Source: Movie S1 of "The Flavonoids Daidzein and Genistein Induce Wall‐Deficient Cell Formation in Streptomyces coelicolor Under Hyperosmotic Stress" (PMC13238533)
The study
The authors grow the filamentous bacterium S. coelicolor on different solid media with added sucrose, and use confocal microscopy to ask which conditions affect cell shape and the cell wall.

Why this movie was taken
It follows living cells of the wild-type strain (M145) on soya flour-mannitol (SFM) medium with 0.64 M sucrose. Cultures were grown on cellophane for 48 h, when, according to the caption, osmotic-stress-induced cells had already formed alongside the hyphae (filaments). They were then moved to fresh medium containing the dyes, inverted onto a dish and imaged at 30°C. SYTO9 (green) stains nucleic acid; FM5-95 (red) stains membrane. There is no cell-wall stain in this movie. Single panel, two colours merged. One frame every 13 min; the printed clock runs from 0 to 364 min, counted from the start of imaging. Scale bar 8 µm.

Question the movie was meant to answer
What do the cells in these cultures do over several hours, and does their shape, size, position or number change?

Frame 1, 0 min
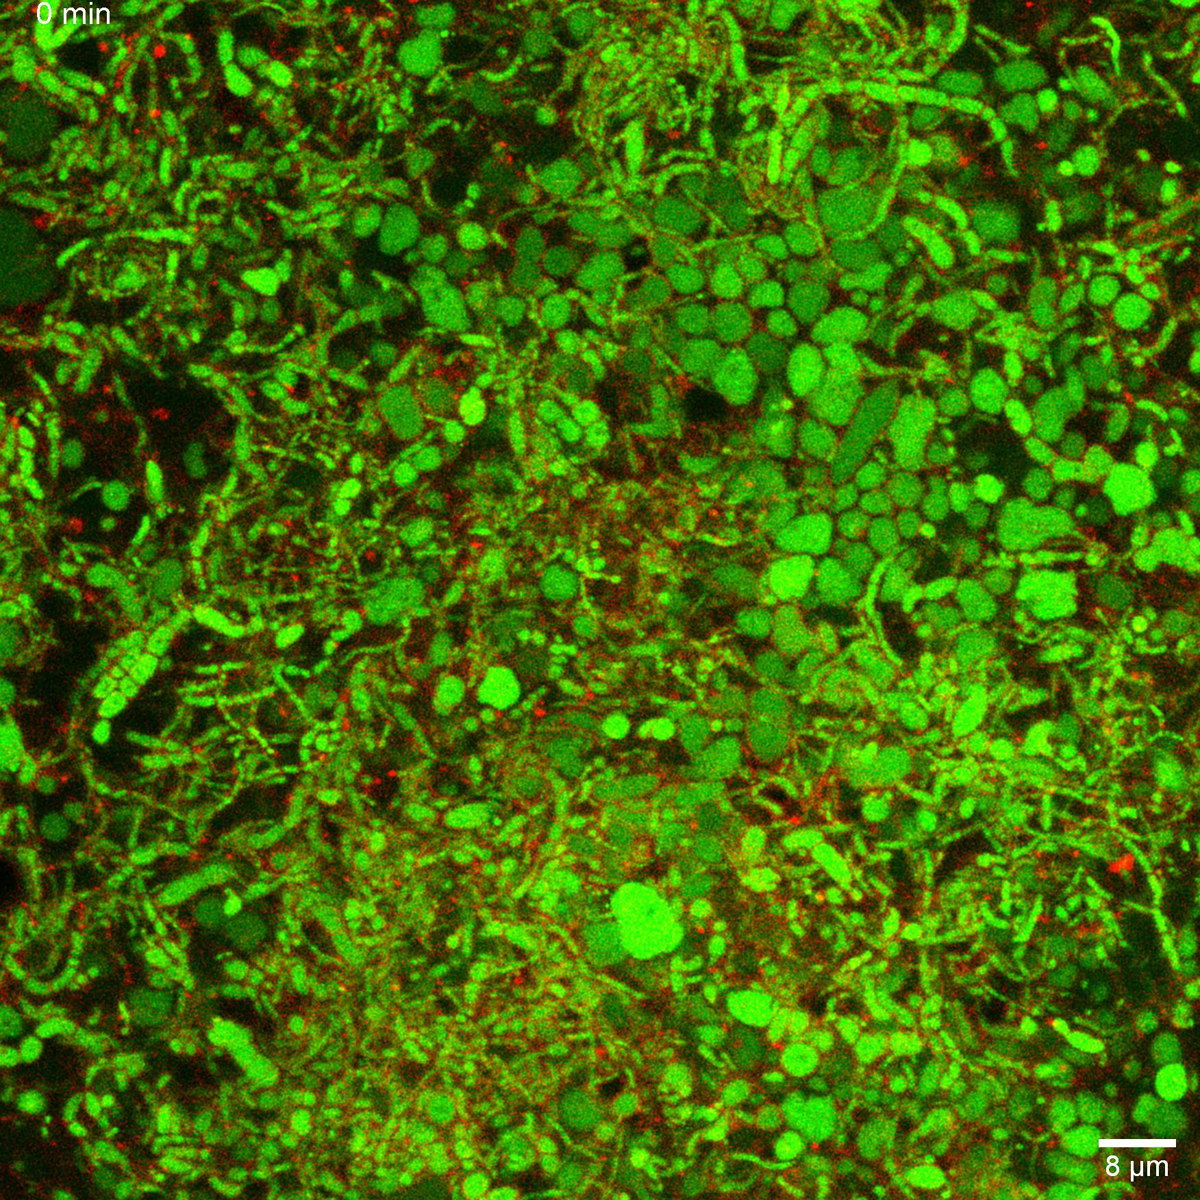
Streptomyces coelicolor normally lives as a mycelium: branching, multigenomic hyphae that lengthen by inserting new wall at their tips and are divided by occasional cross-walls. The rigid wall keeps each filament narrow, while turgor pushes against it. High sucrose draws water out and lowers turgor, and in the related actinomycete Kitasatospora viridifaciens such stress makes hyphal tips extrude round, wall-deficient cells (PMC6279842). This movie asks what the cells do next: keep growing, divide, fuse, burst, move, return to filaments or simply persist.

After 48 h on sucrose, the colony is already a mixture. Hyphae about 1 µm wide form dense mats, and among them sit many round, oval or blocky cells, mostly 2–4 µm across, a few up to about 8 µm, with some dim ones at the field's edge at least that large. SYTO9 fills most of these large cells, so they contain nucleic acid rather than being empty ghosts, although that does not prove they are alive. Their uneven brightness could reflect nucleic acid content, dye entry or depth in the focal plane. Some filaments are swollen and beaded, and one holds a packed cluster of rounded compartments, which suggests that round cells may arise within hyphae; a single frame cannot show that. FM5-95 gives only faint outlines and scattered membrane-rich spots, and without a wall stain, round shape alone does not establish wall loss.

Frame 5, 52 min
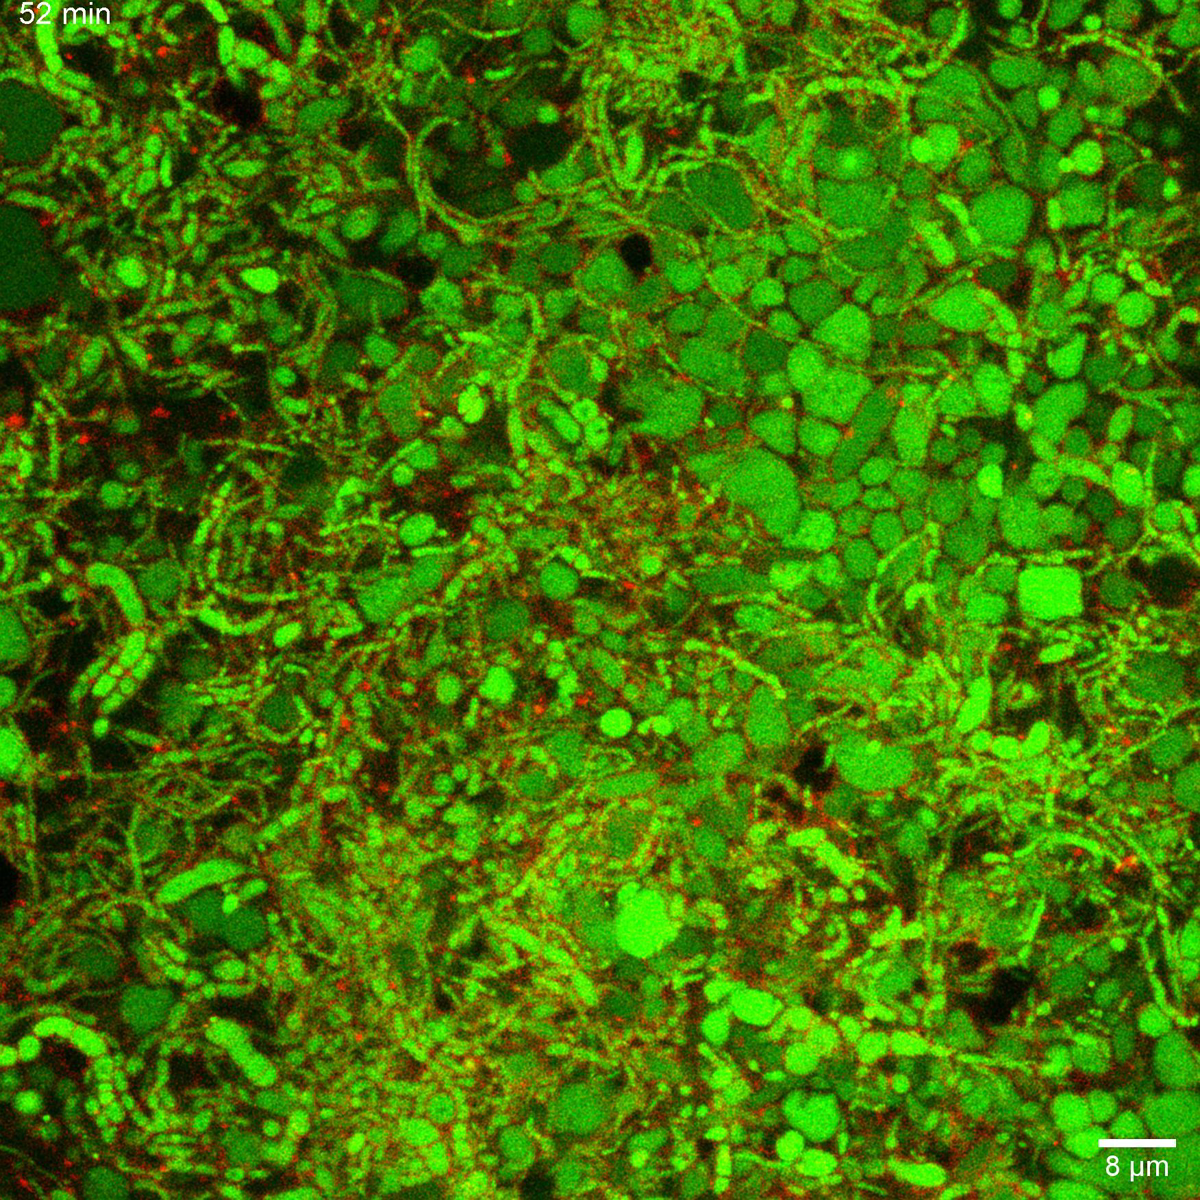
The swollen cells persist for this first hour and shift into free space, but I see no clear division, fusion, bursting or return to filamentous growth. In the packed patch, most cells keep the same neighbours, so they are crowded and largely immobile. The clearest change is at its edge: between 0 and 13 min a cell broadens across an unstained gap about 5 µm wide, and by 52 min its profile is about 7 by 6 µm. Filling a gap that size in 13 min fits a soft cell pressed or settling into space better than growth, although water uptake where the wall is weak could contribute.

Next to it, a curved cell that is only a haze beneath filaments at 0 min gradually gains a sharp outline and spans roughly 10 by 6 µm by 52 min. Because it was already there, it is probably being uncovered rather than newly formed. Over the same period, hyphae come into view across the patch while a bright neighbouring cell's profile shrinks, so the optical section is probably moving through the colony, or the colony is settling. The new hyphal lengths therefore do not establish tip growth either.

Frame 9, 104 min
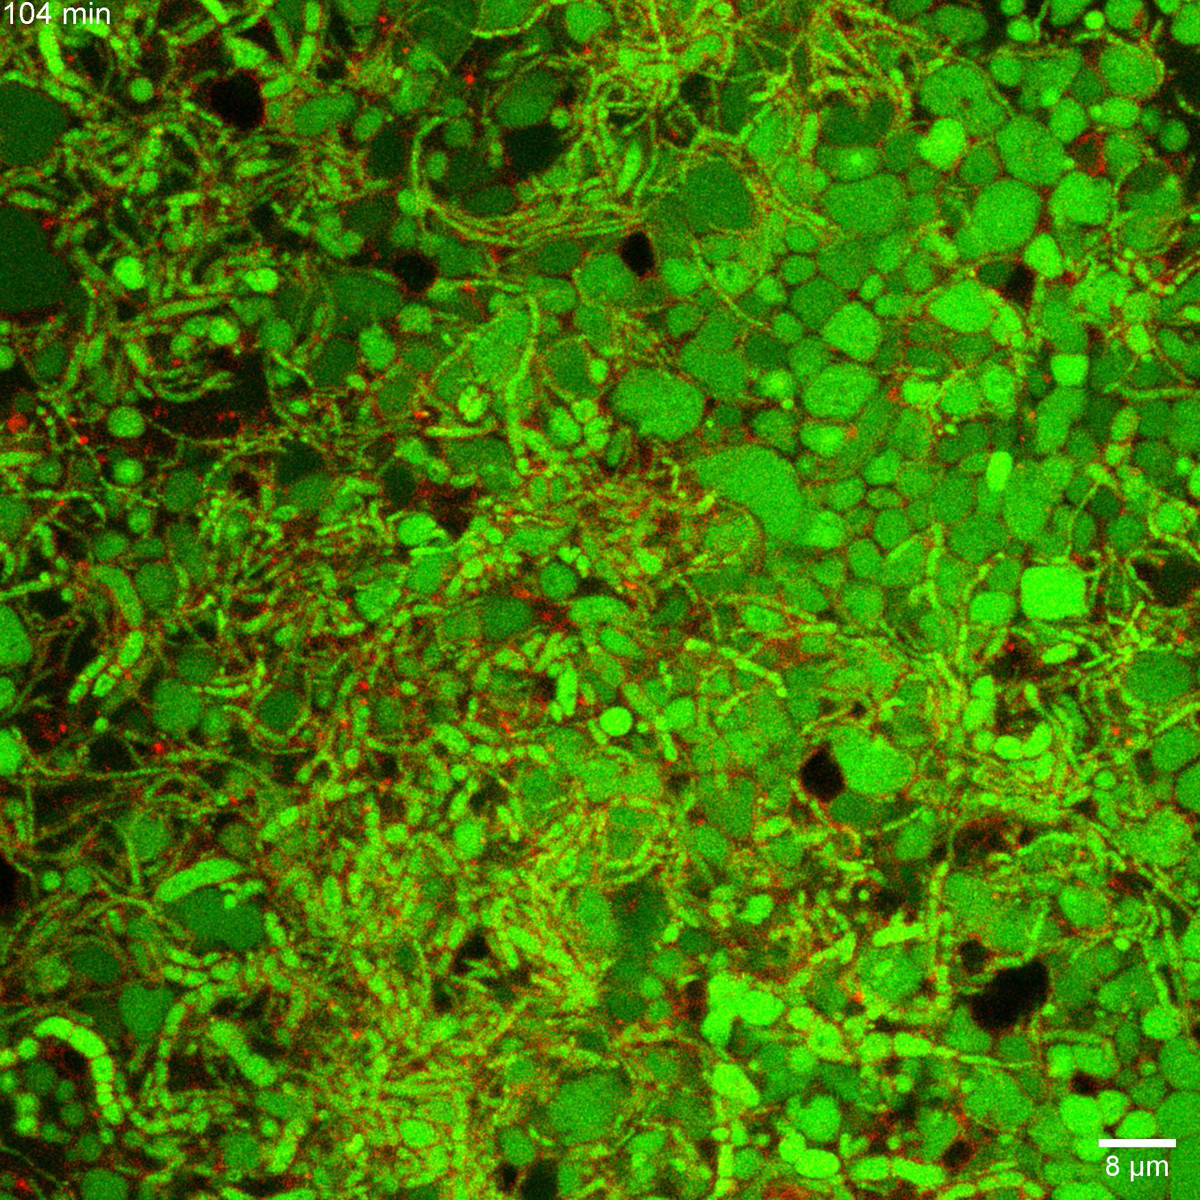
Two swollen cells lyse. The strongly SYTO9-stained cell at the edge of the dense hyphal mat, about 8 µm long, is intact at 52 min and gone by 65 min, leaving only a dim area. A compact, bright cell about 4 µm across at the far side of the packed patch is intact at 91 min; by 104 min its SYTO9 signal has fallen to about a quarter, and an unstained space edged with FM5-95 remains where it was. Surrounding cells keep their places across that step, so a focus change alone is unlikely. A weak wall would leave the membrane to bear the turgor, and rupture would release nucleic acid within minutes. The second loss also shows how some unstained gaps arise.

Gaps can be refilled too. Near the right-hand hyphae, an oval cell about 5 µm across occupies a formerly empty space between 78 and 91 min, probably by slipping in from the narrow profile beside it. The curved cell at the patch edge now spans roughly 15 by 7 µm and its neighbour is a clear oval about 9 by 7 µm, while the blocky, bright cell stays near 6.5 µm. Swelling may contribute, but slow focal drift or settling fits the sharpening outlines and changing hyphae. Two packed cells lose a visible border at 65–78 min but are separate again by 104 min, so they overlapped in depth rather than fused. I see no convincing division.

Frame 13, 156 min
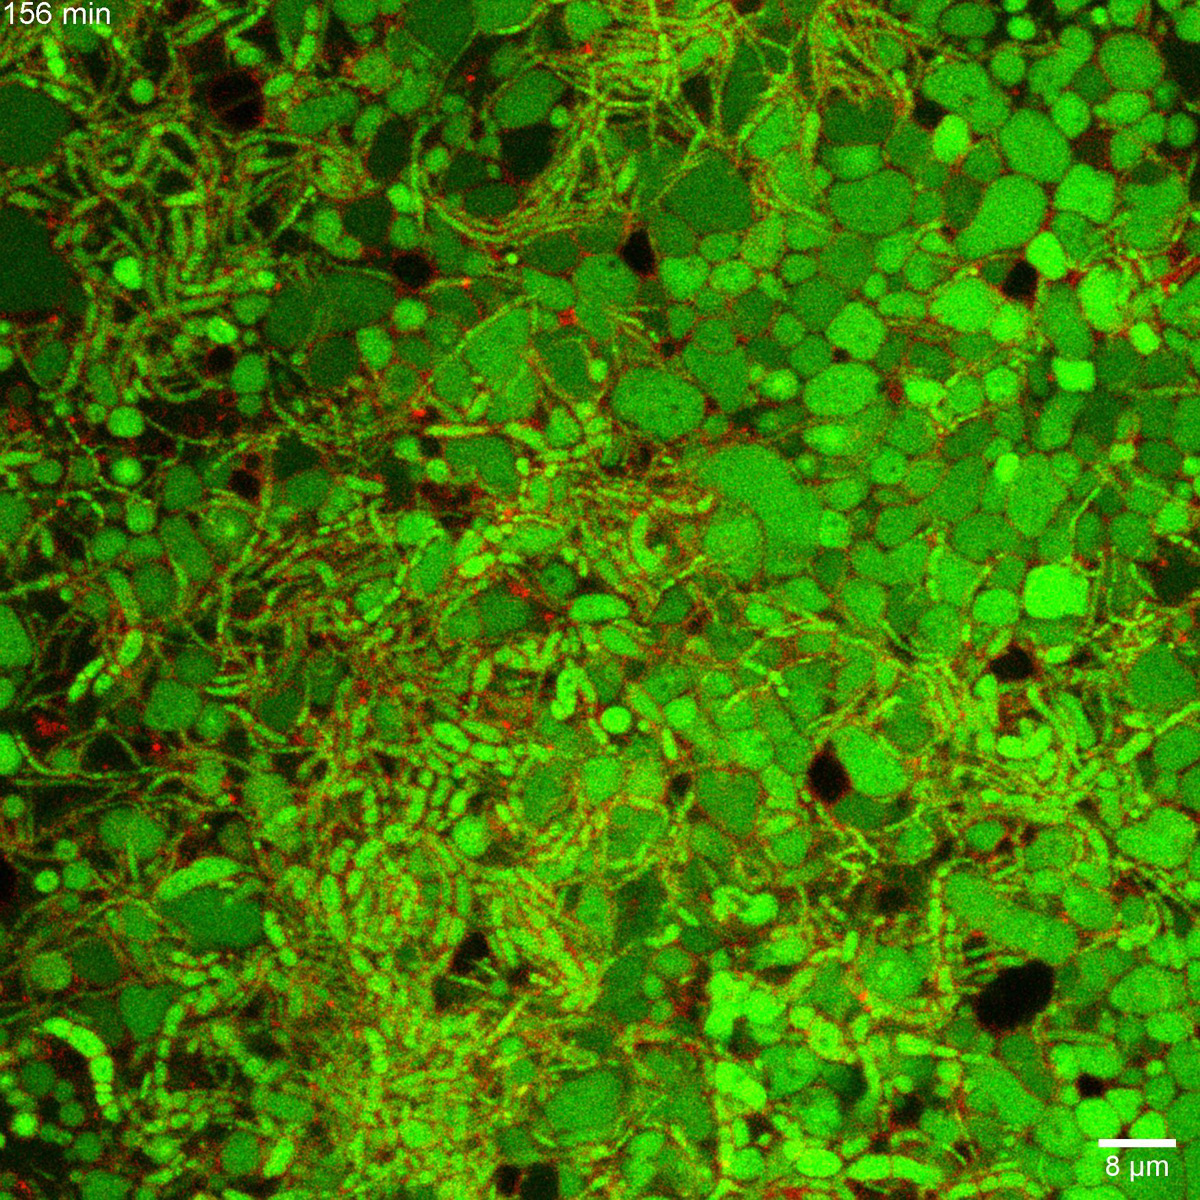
The swollen cells mostly persist and are pushed about by their neighbours, with little sign of further swelling. Beside the left hyphal mat, a round cell about 4 µm across is displaced about 5 µm, mostly between 130 and 156 min, with a smaller cell moving 4 µm ahead of it. A large, dim, sausage-shaped cell comes to occupy the space they leave as hyphae over it fade. Passive squeezing by this larger body is the likeliest cause. In the packed patch, the clear oval stays about 9 by 7 µm and the blocky cell about 6.5 µm, so where both edges can be followed, envelope area and volume are roughly stable.

Next to the largest unstained gap, a cell partly covered by hyphae resolves into a smooth, elongated body about 14 µm long. Overlying filaments fade as its outline sharpens, so it was probably uncovered rather than formed by growth or fusion. Short parallel hyphae also become distinct along the gap; tip growth into free space is possible, but I cannot follow an advancing tip.

FM5-95 still separates neighbouring cells. I see no convincing division, further lysis or filament emerging from a round cell.

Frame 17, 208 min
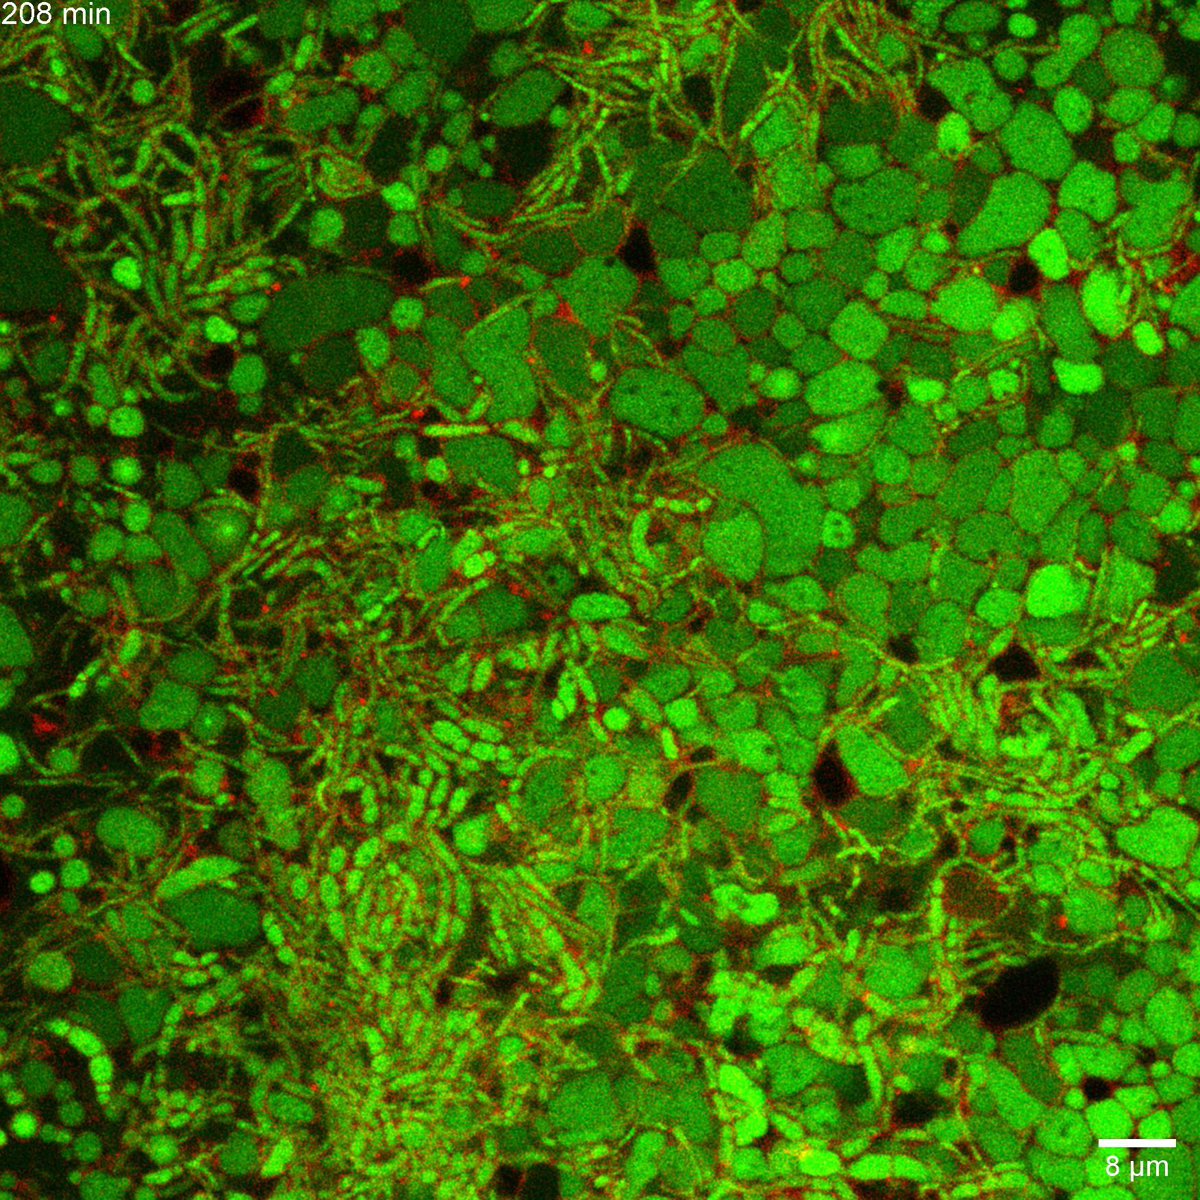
Another swollen cell lyses, with clear membrane left behind. The elongated 14 µm cell beside the largest gap is still smooth and full of SYTO9 at 169 min. By 182 min its body is gone, while the gap and nearby hyphae hold their positions, so focal drift is unlikely. At one end remains a rounded, FM5-95-rich body about 6 µm across, which persists to 208 min. It is probably collapsed or resealed membrane that has lost most of its nucleic acid. Collapse within one 13-min step fits an envelope failing under turgor; the trigger, possibly handling, dye or imaging stress, is unknown.

The burst also rearranges its surroundings. In the same step, swollen cells beyond its far end change outline, and one large oval turns and shifts 2–3 µm, as expected of soft bodies whose local pressure balance has changed.

Most other swollen cells persist. Two blocky cells become more rounded, as could happen if neighbours' pressure eases, although a changing optical section could do the same. Small SYTO9-poor spots become distinct in the 9 by 7 µm oval and several others, perhaps internal vesicles or storage inclusions. I see no convincing division or fusion.

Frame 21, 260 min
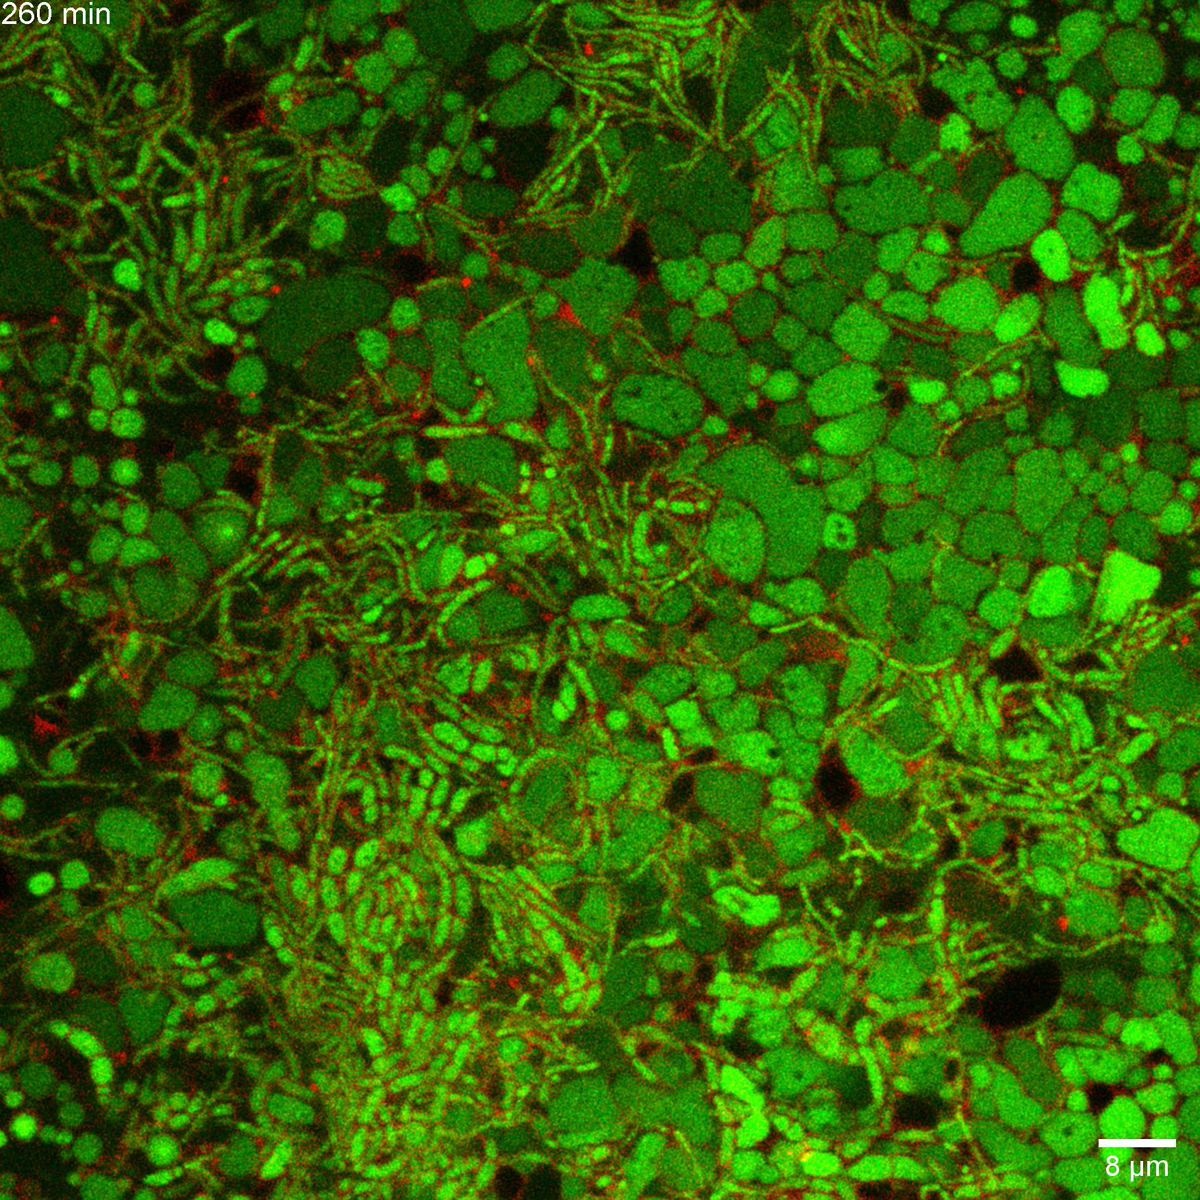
Most swollen cells still persist, but a small one lyses below the packed patch. A slim oval cell about 4 by 2.5 µm keeps a steady SYTO9 signal to 247 min; by 260 min more than half of it is gone and an FM5-95-rich haze has spread through its place. Abrupt nucleic-acid loss with membrane material left in situ fits envelope rupture.

A second loss is less certain. Near the edge of the packed patch, an irregular SYTO9-filled cell about 7–8 µm across shrinks by 221 min to a narrow, oblique body, and by 260 min only hyphae and dim space remain. Slow deflation is possible, but hyphae appear there too, so movement out of the optical section is a strong alternative. The membrane-rich remnant of the earlier lysed cell also loses its outline, as if breaking up.

A trapezoidal cell beside the blocky one becomes much brighter as overlying hyphae fade. It is probably being uncovered, though greater SYTO9 entry through a damaged membrane could add to the signal. The blocky cell's profile shrinks, again pointing to a changing section. The 9 by 7 µm oval keeps its SYTO9-poor spots, and a smaller cell keeps two larger ones, supporting lasting internal structures. I see no convincing division, fusion or hyphal outgrowth.

